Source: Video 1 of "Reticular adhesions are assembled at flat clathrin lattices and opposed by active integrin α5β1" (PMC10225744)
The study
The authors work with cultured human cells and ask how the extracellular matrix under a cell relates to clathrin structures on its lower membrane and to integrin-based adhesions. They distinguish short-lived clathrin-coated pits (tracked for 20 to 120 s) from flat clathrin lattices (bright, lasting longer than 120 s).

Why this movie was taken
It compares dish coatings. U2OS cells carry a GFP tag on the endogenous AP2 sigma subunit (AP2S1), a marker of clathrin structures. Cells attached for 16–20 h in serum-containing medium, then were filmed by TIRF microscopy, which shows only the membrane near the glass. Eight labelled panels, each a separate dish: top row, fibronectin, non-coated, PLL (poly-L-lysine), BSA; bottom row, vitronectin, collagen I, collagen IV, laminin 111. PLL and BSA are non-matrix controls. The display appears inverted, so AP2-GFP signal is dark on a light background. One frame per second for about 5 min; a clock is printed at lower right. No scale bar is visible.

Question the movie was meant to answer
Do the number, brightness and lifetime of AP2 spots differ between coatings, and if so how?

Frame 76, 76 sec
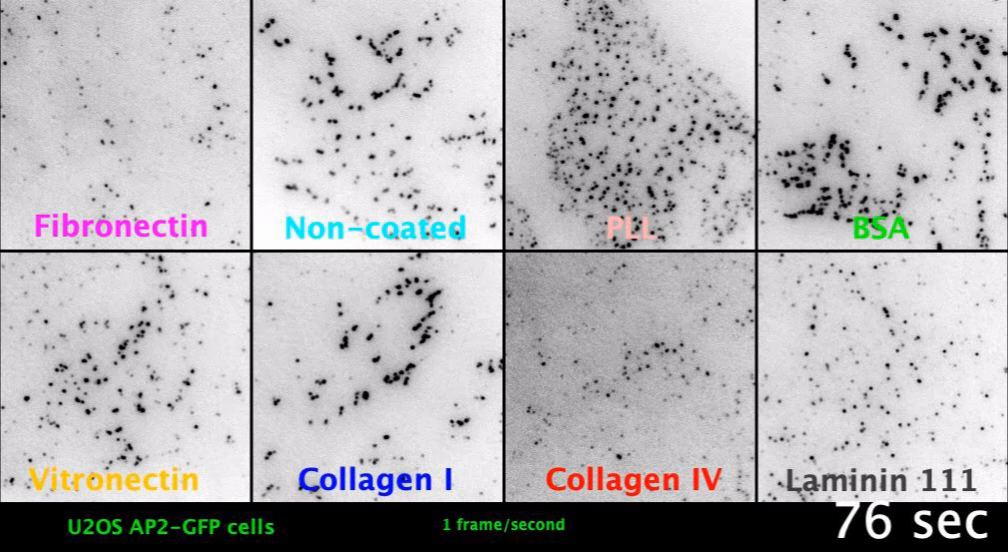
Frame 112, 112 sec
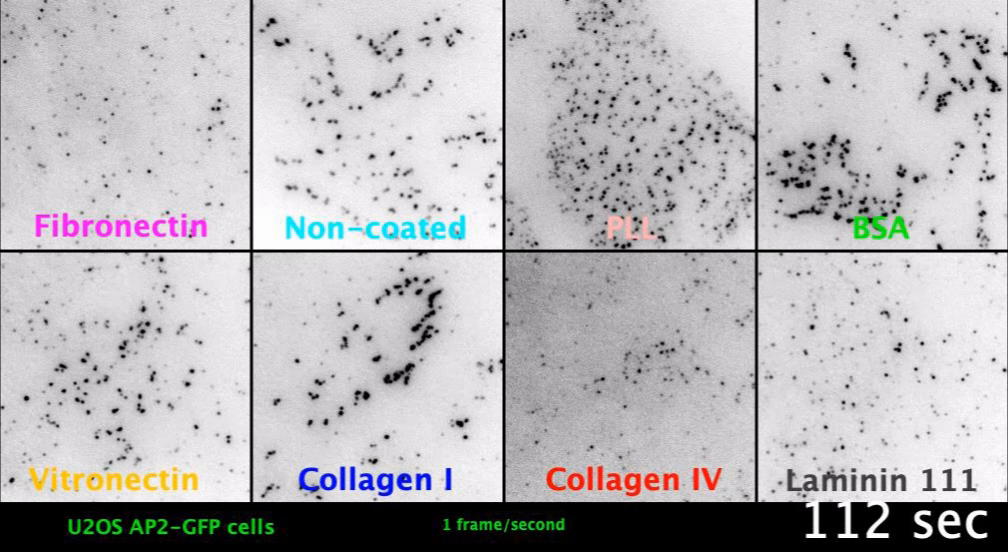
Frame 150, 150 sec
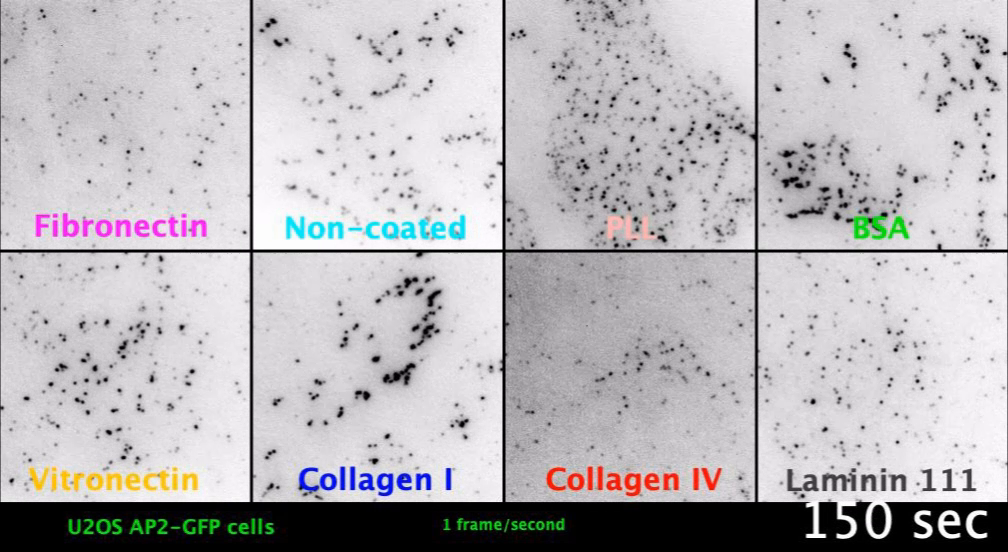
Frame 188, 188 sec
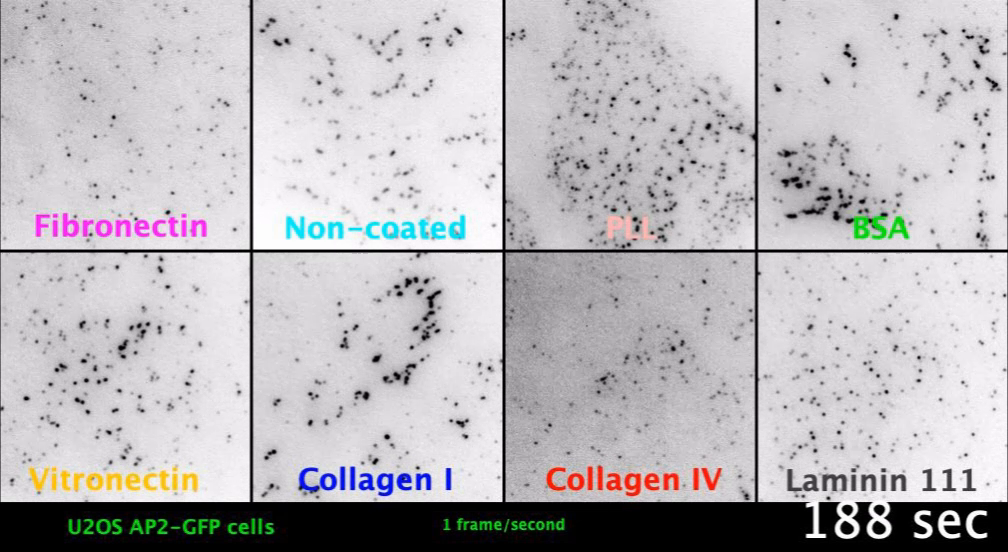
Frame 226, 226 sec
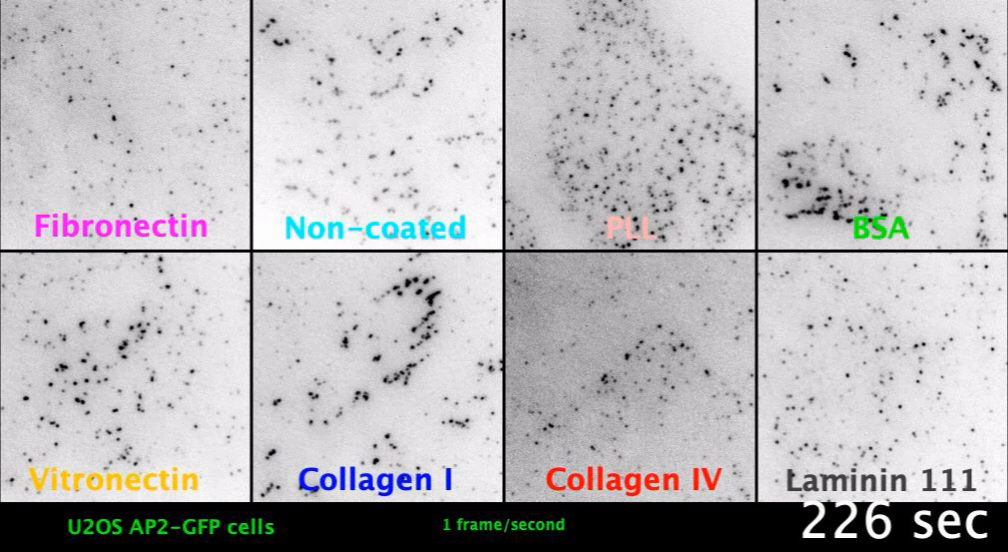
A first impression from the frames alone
AP2 loss and recovery pass through one lattice group in sequence. Seen: the upper patches thin first (about 119–170 s) while the core and lower row stay strong. The core then weakens (about 204–247 s) while the lower row is still prominent. By 281–298 the lower row thins and the upper and core patches regain AP2. Bleaching cannot produce the regain, and a uniform focus change cannot produce opposite changes within one group. Inference: neighbouring lattices may share a regional control, such as a PI(4,5)P2 or actin wave, competition for AP2, or slow rocking of the membrane against the glass. Cortical waves that include endocytic proteins are known in other cells; nothing here shows which applies.

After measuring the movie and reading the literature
Clathrin patches fade regionally, without a travelling wave
In one group of long-lived clathrin patches under one cell, nearly all upper and middle patches (27 of 31) lost over a third of their brightness within five minutes while only 4 of 14 in the lowest row did, but there was no orderly travelling sequence and no clear recovery, and the cause is untested.

Tests that came out against the finding, or could not be run, come first. The proposed order upper, core, lower row fails at its first step: 10 upper and 21 core patches cross every level at statistically indistinguishable times, though so few patches cannot exclude a short delay. Recovery is not established: 6 of 10 upper and 7 of 21 core patches rise late, with intervals including zero. A membrane dye, lipid or actin sensor, bleaching calibration and a second BSA movie do not exist here.

What is seen is regional fading in one group of flat clathrin lattices, the long-lived AP2 patches tied to integrin-based adhesion. Over five minutes 10 of 10 upper, 17 of 21 core and 5 of 7 intermediate patches fall below 65% of their starting signal, against 4 of 14 in the lowest row. The contrast survives position shuffling and removal of clipped patches. Brighter patches do fall later, so brightness is part of it. These data describe fading and holding neighbours, not a front.

The cause is untested. I first read the haze between patches as a sign that the membrane was leaving the glass, since it fell with the patches. A halo test reversed that: glow measured around an isolated patch chain, summed over the group, predicts a drop of 23 grey levels in the core, against 20 observed, and the remaining diffuse signal does not fall. The haze therefore gives no support to contact change, and slightly favours loss of AP2 from the lattices themselves. The kernel comes from one chain, so this is suggestive only. Bleaching certainly cannot be dismissed: non-coated and PLL patches end at 0.31 and 0.38 of the start, and the authors call bleaching unavoidable. Bleaching alone must still explain why a row in the same field keeps 0.80.

In Video 2 only 8 of 32 patches fade, without the described cycle, though timing is clustered there too, as in some other panels. Clustering is thus not special to BSA. Videos 3 and 4 cannot test it.

The source paper uses this movie for lattice proportion. Fig 1 and Fig S1 show the experiment; S1A kymographs show strips fading but no spatial order. Fig 9 shows loss near a wound edge over hours. PMC5511353, the nearest work opened, already reports large plaque fluctuations and disassembly. What may be left is neighbour-clustered fading with one spared row, in a single group. I score that low.

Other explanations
1. Membrane-to-glass contact change or rocking, about 25%. I first favoured it because haze tracked patches (r=0.98, lag 0-5 s). The halo test came out against that argument: the haze fall is accounted for by patch halo. Also against: haze and lower-row signal correlate weakly (r=0.28), and haze per patch rises in the upper part (1.42 to 1.78) but falls in the upper-right group (0.85 to 0.36), a check. Not excluded without a membrane dye. 2. Bleaching alone, perhaps with uneven light or exchange, about 20%, and very likely a contributor. For: end/start 0.31 non-coated, 0.38 PLL, 0.45 BSA lower, 0.30 BSA upper-right; authors call bleaching unavoidable. Against: lower row keeps 0.80, and background rises in the upper-left field (32 to 43). The illumination map is unknown. 3. Travelling PI(4,5)P2 or actin wave, under 5%. Against: no resolved upper-to-core delay, no established recovery; detrended correlation is only 0.08-0.11 within 35 px and 0.03-0.05 beyond. 4. Clipping: small effect. 5. Uniform focus shift: cannot by itself give divergent regions.

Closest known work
Nearest: PMC5511353 (opened by keyword). Same: kymographs of plaques in live TIRF with quick, large fluctuations in shape and density, and some disassembly. Different: clathrin light chain in HeLa, individual plaques, no regional grouping in passages read. PMC2731173 (opened by keyword): plaques form, move inward and dissolve with local actin; individual plaques. PMC10225744 (source, opened): FCL loss near a wound edge over hours, not minutes inside one group. PMC10920918 (opened by keyword): clathrin much shorter-lived than the beta5 scaffold; no group sequence in passages read. PMC6148028: listed in search only, not opened. Wave searches listed no flat-lattice wave, but short searches cannot show absence. Left as possibly new: only that fall times cluster among neighbours with one spared row, in one group.

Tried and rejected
Tests needed but impossible here: membrane marker, PI(4,5)P2 or actin sensor, bleaching or illumination calibration, repeat BSA cell. Rejected: contact inference from haze (halo test); drift and splices; saturation as main cause; ordered upper-to-core front; special recovery, since rebound above 0.15 occurs in 29% of lower-group patches, 28% PLL, 40% vitronectin, 44% collagen I. A check returned nothing and was rerun as a check. Small-spot brightness in the upper-left field fell at the median (67 to 31) but less at the 90th percentile (130 to 117, clipping possible); spots of mixed lifetime, so not used as a bleaching correction. No speed given: no scale bar.

